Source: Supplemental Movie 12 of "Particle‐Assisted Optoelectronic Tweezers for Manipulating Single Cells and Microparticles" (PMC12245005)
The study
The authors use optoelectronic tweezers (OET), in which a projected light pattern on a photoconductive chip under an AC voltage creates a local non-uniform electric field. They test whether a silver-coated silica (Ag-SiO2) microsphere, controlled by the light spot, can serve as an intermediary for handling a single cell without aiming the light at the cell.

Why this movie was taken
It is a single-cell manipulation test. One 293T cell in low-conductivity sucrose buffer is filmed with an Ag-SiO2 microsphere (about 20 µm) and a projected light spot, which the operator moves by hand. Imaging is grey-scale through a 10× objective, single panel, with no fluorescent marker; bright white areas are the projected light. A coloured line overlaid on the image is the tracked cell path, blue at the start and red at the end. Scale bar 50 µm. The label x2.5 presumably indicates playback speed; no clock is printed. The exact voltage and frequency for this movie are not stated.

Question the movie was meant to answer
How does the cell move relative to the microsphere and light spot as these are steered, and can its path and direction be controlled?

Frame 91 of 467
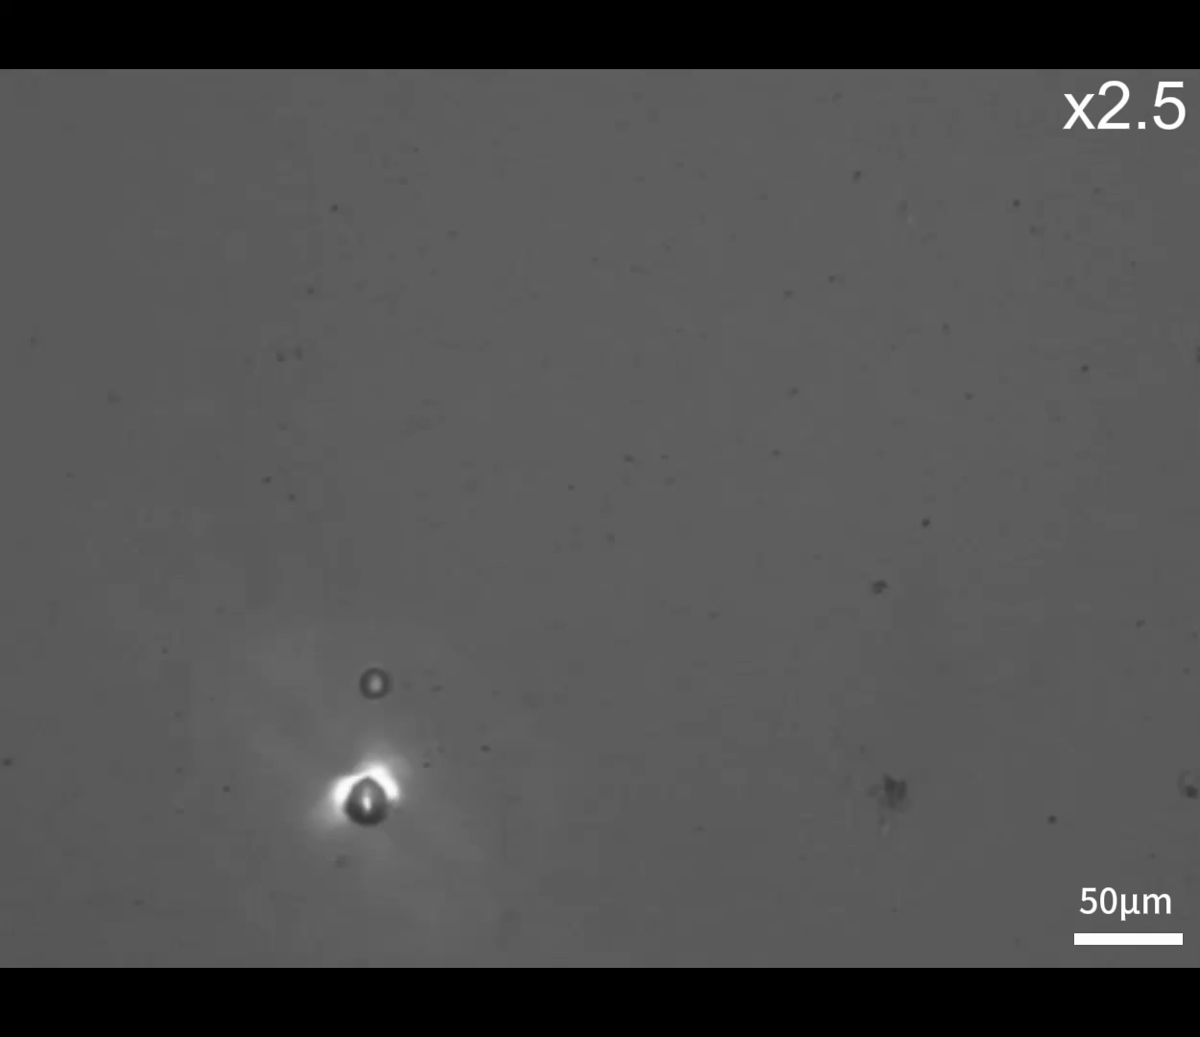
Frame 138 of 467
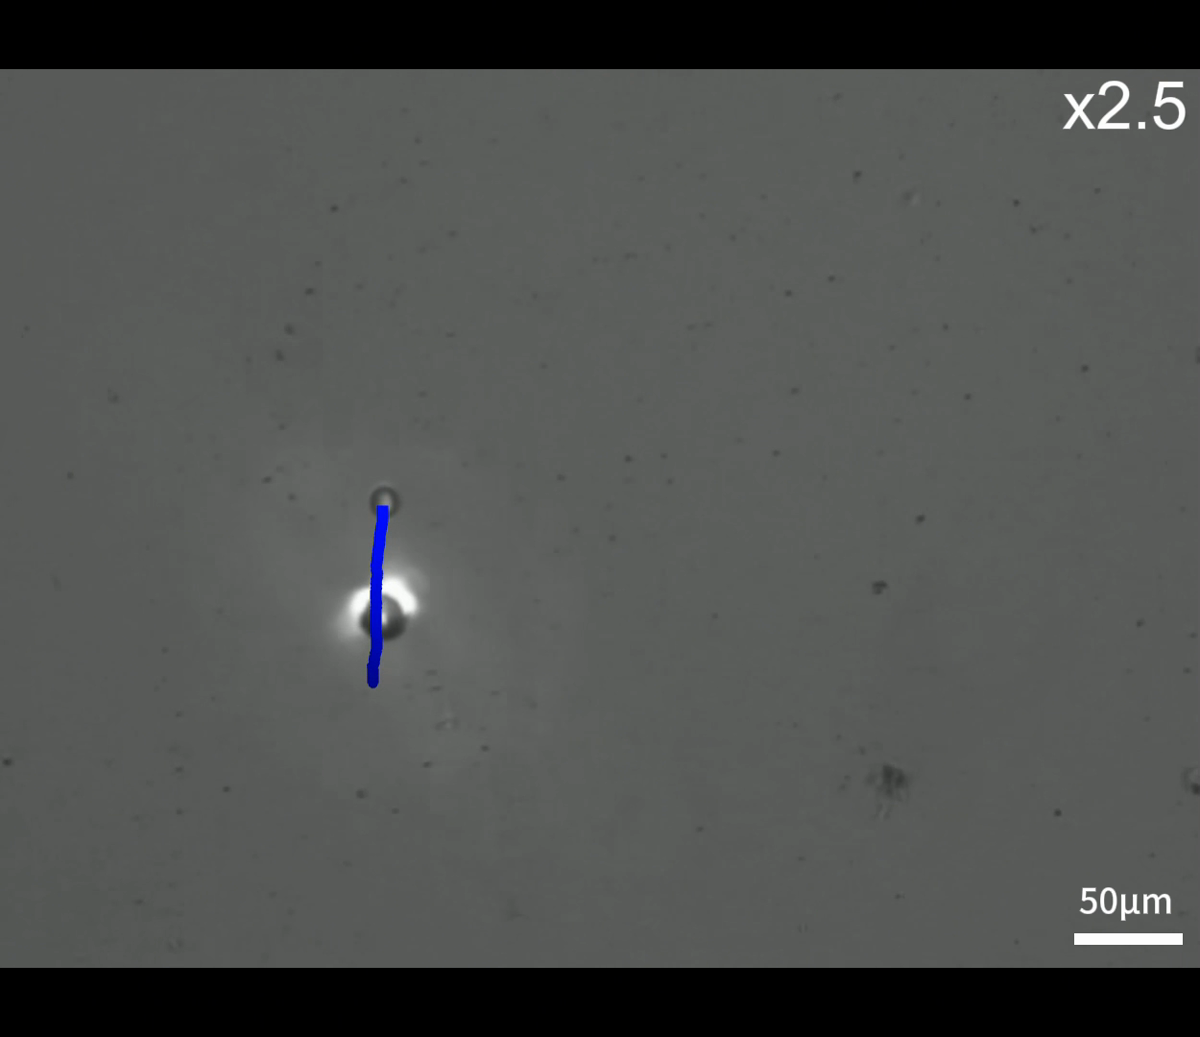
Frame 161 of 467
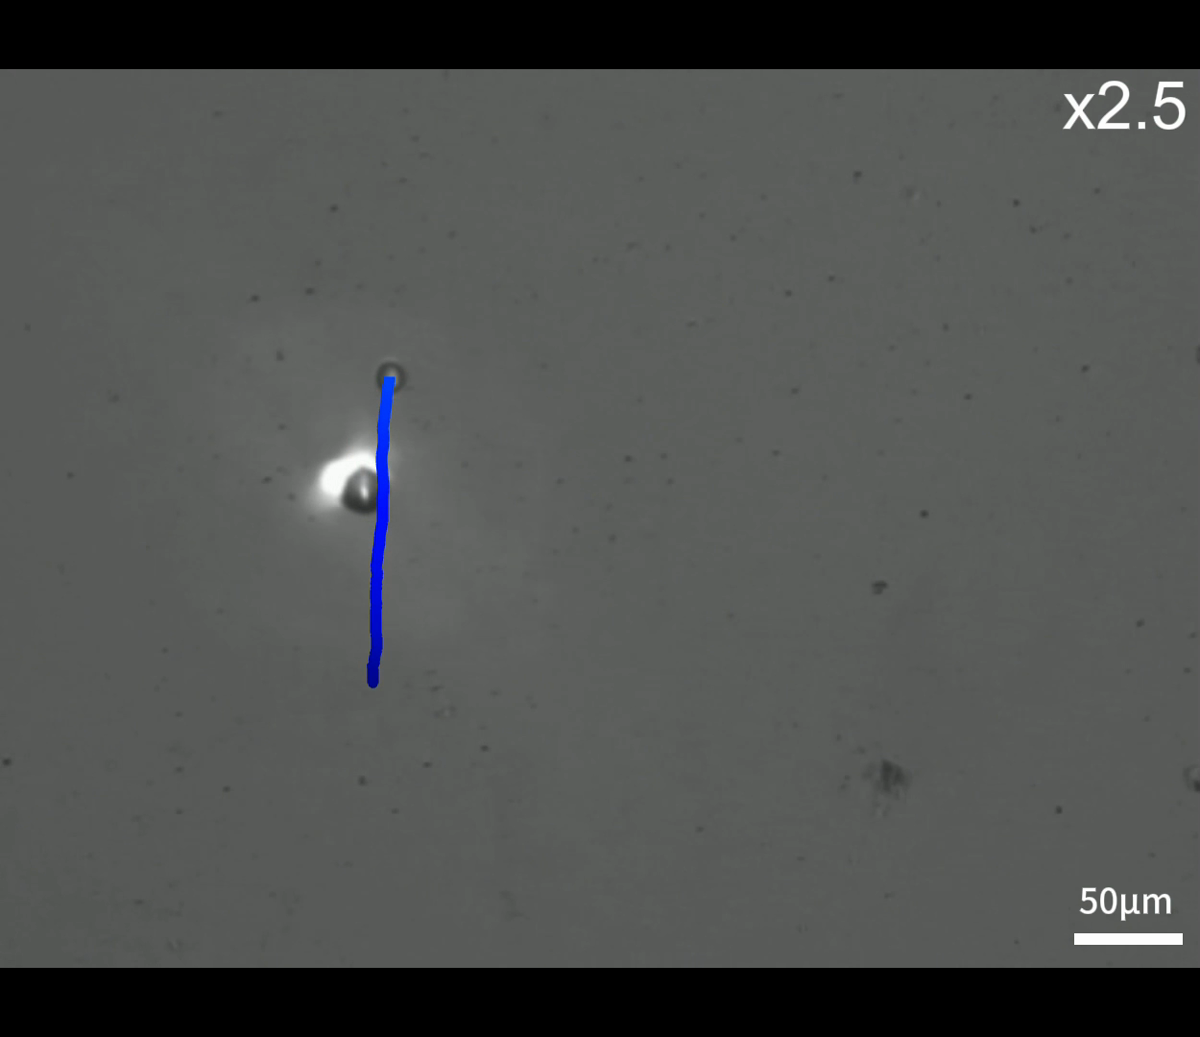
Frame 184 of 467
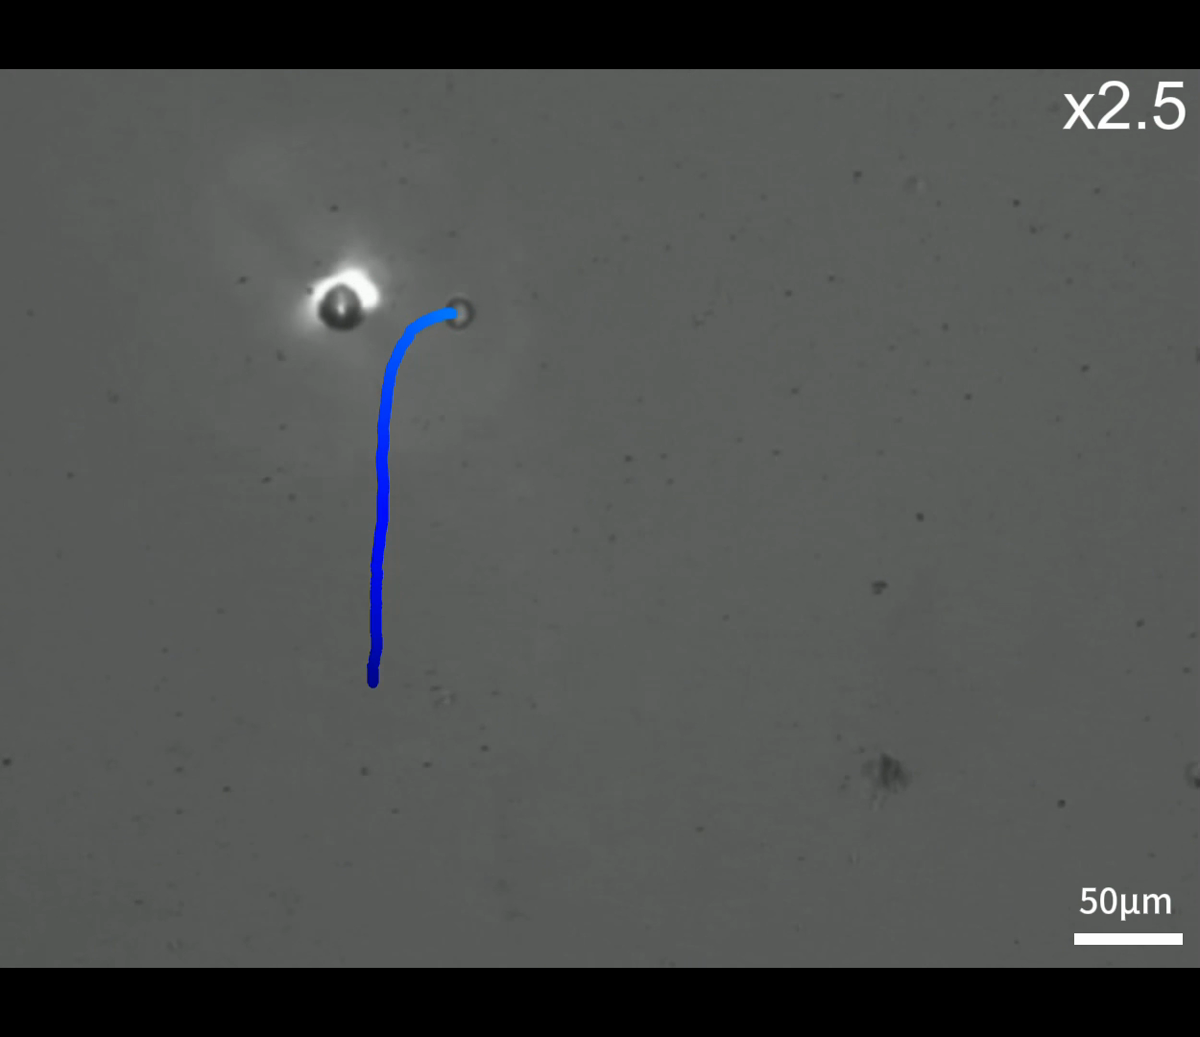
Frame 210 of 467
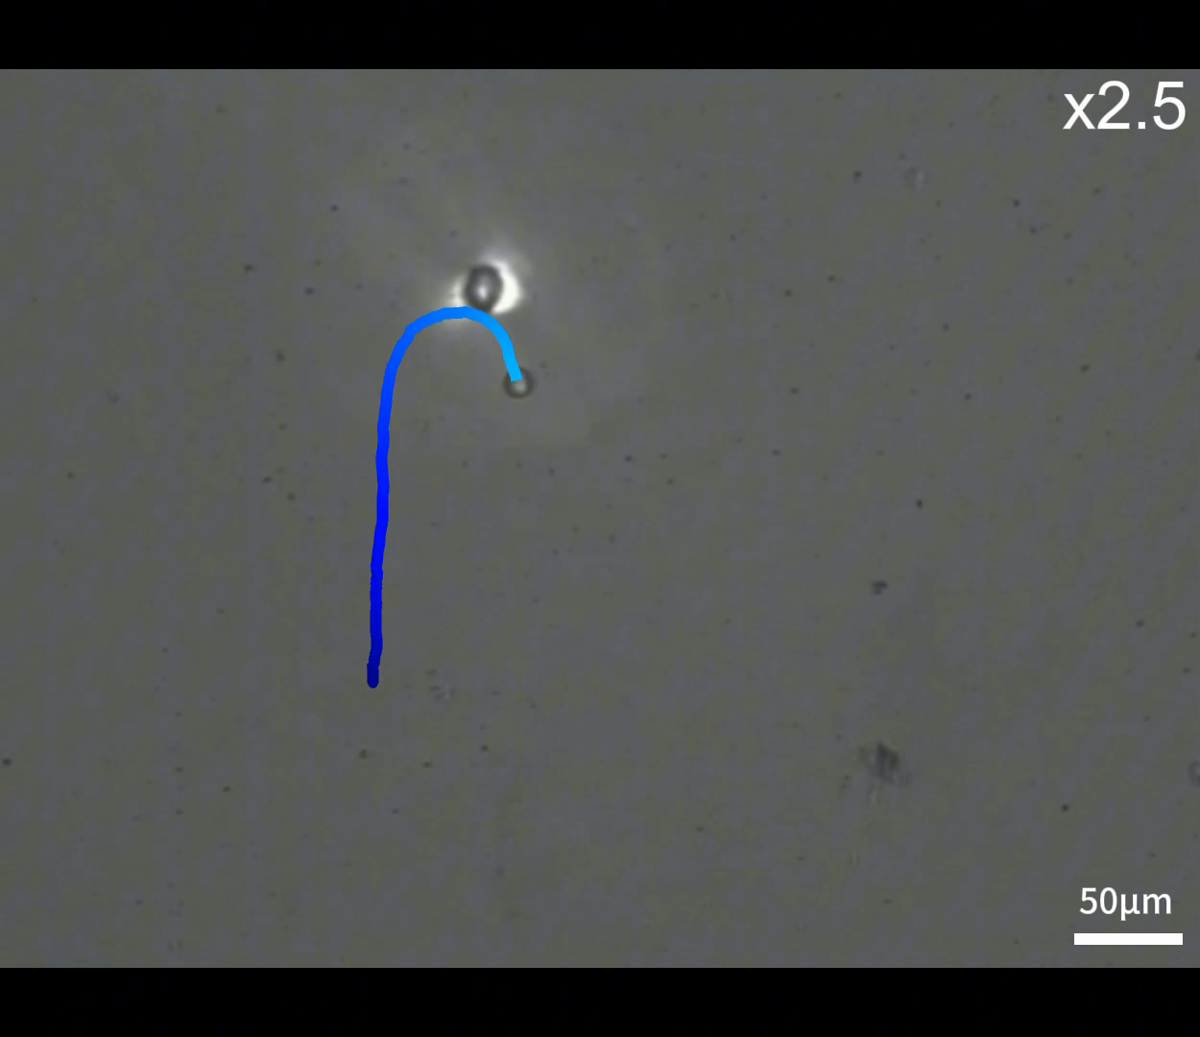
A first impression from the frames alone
The cell's pace seems to depend on whether the sphere is approaching, not only on how far away it is. Seen (approximate, from contact sheets): in 91-101 the sphere is nearly at rest and the cell covers about 13 µm in 10 frames at roughly 54-66 µm spacing. In 112-123 the sphere advances at 57-60 µm and the cell covers about 22 µm in 11 frames, roughly 1.5 times the pace at similar mean spacing. At the end the reverse occurs: Note 16 measured the pace halving as the sphere stops, with the gap opening only from 41 to 44 µm, which is among the closest spacings in the movie. The notes' separate anomalies fit the same rule: slowing when the sphere moves sideways (about 270), no speed-up in the sideways sprints (about 317, 383), and faster motion when it swings in behind (about 342) or surges (about 360) at nearly unchanged gap. Inference: two parts may act together, a static repulsion plus a part that scales with the sphere's velocity along the sphere-cell line. The second could be displaced fluid, or stronger sphere polarisation when the light is pulled ahead to make it move. The earlier wake argument excludes pure drag but not this component. Caveat: at a held gap the two speeds must match anyway, so only the rest and sideways periods are informative.

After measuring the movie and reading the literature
Pushed cell slows when its bead rests
A cell pushed by a light-steered silver bead slows when the bead rests; in this movie much of that goes with the lit edge being farther from the cell, and whether the bead's own approach adds a push is unsettled.

A 293T cell is herded by a silver-coated bead that follows a hand-steered light spot. The first reader proposed that the cell's pace depends on whether the bead is approaching, not only on distance. Separating these needs a parked lit bead at set distances; no film here contains that test.

The slowing is real in both rests of this movie, in one cell. With the bead parked (frames 91-101) the cell moves 1.27 µm/frame; with it advancing (112-123), 1.97. At the end pace falls from 2.56 to 1.27-1.49 as the bead stops, with spacing growing only 3 µm. Sideways stretches are not uniformly slow.

Distance to the bead's centre is a poor ruler here. It fails to predict pace across 55 moving windows (cross-validated R2 -0.30; 0.16 with direction allowed), while distance to the nearest lit edge gives 0.50. The operator pulls the light ahead to move the bead, so advancing brings the lit edge nearer. At the end the light left the cell side first: its edge retreated 9 µm.

The edge does not settle it. Fitted while the bead moves, the edge rule predicts the farther rest but overshoots the nearer ones by 0.4-0.8 µm/frame. Adding approach speed predicts four of five overlapping rest segments better, which favours the first reader. Its coefficient is 0.23±0.07, with smaller placebo values of about 0.1; slow edge bias of 2-3 µm could also manufacture it, though bias that large was assumed. The fastest approach (110-115) shows little excess, which does not fit a simple velocity term.

Movie 11 is mixed. Of three usable stops, two show no deficit at rest and one, badly tracked, does. While moving, its approach coefficients are all positive (0.13, 0.33, 0.46), but the edge beats centre distance clearly in only one panel; one favours centre distance and one is predicted by neither. Frozen frames and three-frame video pulsing were excluded as evidence.

The paper plots lit-edge distance against steady speed (Fig 6G,H), treats forces as quasi-static, and never compares resting with advancing beads. The nearest other paper opened reports faster cells nearer the light, without a bead.

Seen: slowing at rest, and a moving lit edge that goes with much of it. Untested: the mechanism, and whether approach itself pushes. A fluid push of 0.06-0.12 of bead speed is expected by inference. I put a real approach term at about one in three.

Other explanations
1. A real approach term on top of distance (35%), by displaced fluid. Inference from Stokes flow: a 10 µm sphere near a wall at 50 µm spacing gives the cell about 0.06-0.12 of the sphere's speed, below the fitted 0.13-0.46. For: better out-of-sample rest prediction in Movie 12 and positive coefficients in 4 of 4 testable runs. Against: 110-115, the fastest approach (3.07), has only 0.28 excess over rest at the same edge, while 115-123 (2.07) has more; Movie 11 panels 1 and 3 show no deficit at rest.
2. Stronger sphere polarisation when light is pulled ahead: not separable from the best explanation.
3. Held gap plus slow edge-measurement error: can create a coefficient of this size if bias reaches 2-3 µm; does not by itself explain the rest deficits.
4. Frame resampling: explains frame-to-frame pulses only.
5. Ambient drift of 0.1-0.2 µm/frame upward: real, leaves deficits in both near rests.
6. Direction or image offset: adding direction lifts edge R2 to 0.73, so some bias by heading is present and unexplained.
7. Cell start-up or adhesion: pace rises 1.5 to 2.4 over 105-134; not excluded.

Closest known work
PMC12245005 (opened): same system; steady pace against lit-edge distance (Fig 6H). No rest, sideways or approach comparison.
PMC10972513 (opened, relevant passages): cell speed under light-induced DEP rises as the light spot gets nearer. Same distance rule; direct attraction, no intermediary bead.
Abstracts only: PMC5823901 (active colloid as mobile electrode that attracts or repels targets), PMC12462561 (unwanted hydrodynamic coupling in optical micromanipulation), PMC10238198 and PMC5013433 (metal-coated particles in OET).
Left as new: only the rest-versus-approach comparison at matched lit-edge distance, which is unresolved. None of 6 searches found it.

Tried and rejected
- Sphere-centre distance as sole control in Movie 12: R2 -0.30; with direction 0.16.
- Frame-by-frame cross-correlation (0.66 at lag 0): 3-frame resampling.
- Stage motion: small fixed specks stay, only a debris clump drifts.
- Uneven playback at the start: debris clock is even.
- Movie 11 'rests' with zero pace: frozen video.
- First sphere trackers locked on cell or trail, replaced and inspected. One attempt gave no output.
- My earlier claim that the lit edge is the main control in general: narrowed after a check.

